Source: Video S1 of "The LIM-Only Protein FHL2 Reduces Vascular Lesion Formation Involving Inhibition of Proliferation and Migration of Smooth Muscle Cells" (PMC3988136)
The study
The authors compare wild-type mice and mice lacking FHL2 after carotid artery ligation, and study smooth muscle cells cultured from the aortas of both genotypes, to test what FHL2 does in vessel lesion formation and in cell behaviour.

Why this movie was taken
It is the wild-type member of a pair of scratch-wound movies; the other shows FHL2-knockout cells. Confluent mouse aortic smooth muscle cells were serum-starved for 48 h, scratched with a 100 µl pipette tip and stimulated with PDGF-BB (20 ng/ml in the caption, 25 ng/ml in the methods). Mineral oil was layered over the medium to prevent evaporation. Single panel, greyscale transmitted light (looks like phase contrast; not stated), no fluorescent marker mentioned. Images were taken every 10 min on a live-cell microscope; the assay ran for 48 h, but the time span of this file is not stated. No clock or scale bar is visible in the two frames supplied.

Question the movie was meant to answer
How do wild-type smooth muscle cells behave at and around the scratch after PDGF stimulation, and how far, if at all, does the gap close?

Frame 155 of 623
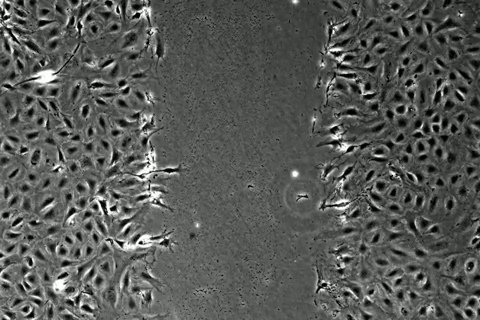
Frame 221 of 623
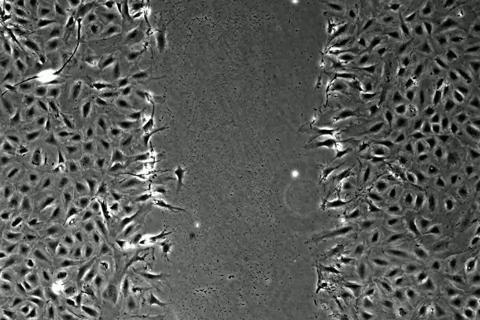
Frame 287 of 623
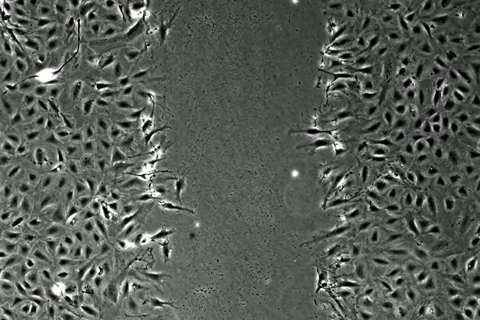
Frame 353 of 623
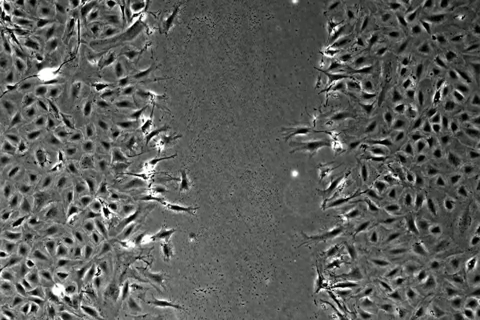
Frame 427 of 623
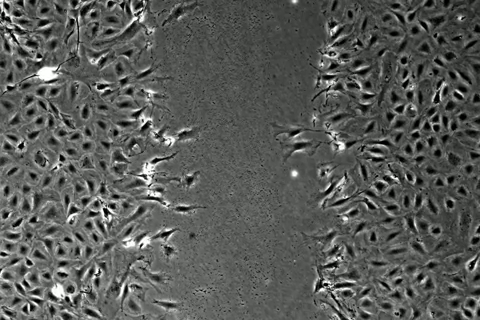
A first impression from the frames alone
Leaders on both sides stay tied to the sheet by long, slow-to-release tails. Seen: the left leader keeps a thin, beaded tail long after its body clears the tear. The upper right leader also has a thin tail running back to the margin from about 390 almost to the end, while its body reshapes more than it travels. Known: FHL2 binds integrins, and rear release requires adhesion disassembly and myosin tension. Inference: rear release, rather than protrusion, may limit these FHL2-containing cells, since fronts form early and bodies lag. This gives a specific mechanism to test for the faster closure in the knockout movie.

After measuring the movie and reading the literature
Trailing tails occur with and without FHL2
Three normal muscle cells at the scratch trail long thin tails for hours, but at least two cells lacking FHL2 do so too, and only two of the four cells that could be compared moved forward faster once the tail let go, so the movies do not show that slow tail release explains the slower normal cells.

What could not be tested comes first: adhesions were not imaged, the files' time and length scales are not given, and only three leaders per genotype in one movie each were followed. No claim about tail lifetime with and without FHL2 can be made.

Cells that crawl out of a sheet must let go at the back. The first reader saw wild-type leaders dragging thin tails and suggested that slow release, helped by FHL2, holds them back.

The tails are real in 3 of 3 wild-type leaders examined. The stated timings are not. The left leader's strand separates from the cell at about frame 217-233, then remains on the sheet side. The upper right tail looks free of the margin by about 521-541, though a mean-strength test does not show the break. That cell also travels steadily, about 49 px, with its front 22-29 px ahead of its body throughout: the body does not fall increasingly behind.

Is the tail a brake? Four cells allow a before-and-after comparison, and they split. In two, forward speed rose around release: the wild-type upper right leader (0.17 to 0.37 px per picture) and, in the knockout movie, the upper right cell (0.40 to 1.18). In two it did not: the wild-type left leader stopped as its tail faded and stayed put afterwards (0.08, then 0.01), and the lower right leader hardly changed (0.26 to 0.29). The left leader lost its forward point and turned sideways at the same time, so a front-based stall is as good an account for it. A stretched tail may slow some cells for a while; this is inference.

Is it linked to FHL2? Tails are confirmed in 2 of 3 knockout leaders, each for at least about 25 distinct pictures; threads on the third do not exceed noise. The wild-type left tail lasted about 20 pictures and the upper right one longer than either knockout tail. So tails are not peculiar to FHL2-containing cells, and the knockout cell that speeds up on release argues that any braking is not either. A difference in degree is not excluded.

The source paper reports faster knockout closure and credits ERK signalling. It does not describe tails and says the focal adhesion role was not explored. Rear release and long trailing fibres are established features of migration, and a later study ties FHL2 in human aortic muscle cells to lamellipodia and Rac1, with the opposite sign.

Verdict: a real, ordinary feature with overstated timings. Its proposed cause is untested here, and its link to FHL2 is not shown. The useful test is tail lifetime in many cells of both genotypes with an adhesion marker.

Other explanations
1. FHL2 slows rear release and this limits WT closure (first reader), about 0.08. For: WT upper right has the longest tail and speeds up around release; FHL2 sits at focal adhesions in another cell type. Against: 2 of 3 KO leaders also have tails of at least about 25 pictures; WT left does not advance on release; no growing lag in the one cell measured.
2. A stretched tail briefly slows individual cells whatever the genotype, about 0.4; overlaps the best explanation. For: 2 of 4 cells speed up around release, one of them KO. Against: 2 of 4 do not; release times are loose.
3. Loss or turning of the forward protrusion causes the stalls, about 0.45; can coexist with 2. For: WT left turns sideways as it stops. Against: one cell, and the tail fades at the same time.
4. Part of the WT left strand is a process of a sheet cell, about 0.25 after frame 217: it stays with the sheet and touches the cell again.
5. Imaging artefact, below 0.03 for the WT tails and KO left tail. KO right threads may be noise.

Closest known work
Nearest opened: PMC5385055, review of smooth muscle migration: protrusion, rear retraction and rear adhesion disassembly are the standard cycle. Same: rear release as a step. Differs: no FHL2 or tail timing in the passages read. Left as new: only descriptive timings of a few tails.
PMC9786993 (opened): long retraction fibres trail behind migrating cells and adhere to the dish. Same kind of strand; other cells.
PMC12423778 (opened): tagged FHL2 colocalises with vinculin at focal adhesions in U2OS cells; no rear-release test in passages read.
PMC6933399 (opened): FHL2 inhibition reduces lamellipodia, Rac1-GTP and migration in human aortic SMCs, the opposite direction to the source paper and a front-based account.
PMC10881163 (abstract only): fibroblasts retract a narrow trailing edge irregularly and abruptly.
PMC3988136 (source, opened): faster KO closure, no tails.

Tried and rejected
First tracks followed neighbouring cells and were restarted. Band darkness was confounded by phase halo and replaced by a ridge-path test with an empty-gap null. Its KO values depended on brightness normalisation, so the test was rerun without it and with frame-matched nulls: this withdrew my earlier claim of three KO cells with tails (now two of three) and the claim that KO right moved equally fast with and without its threads. The earlier averages for KO upper right (0.86 and 0.63) hid a slow phase while the tail or thread was visible; now stated. KO left track was lost after frame 249 and is not used for speed; that cell rounds up by 314. Texture gap width was not comparable between movies. Searches for FHL2 and rear retraction found no direct test.

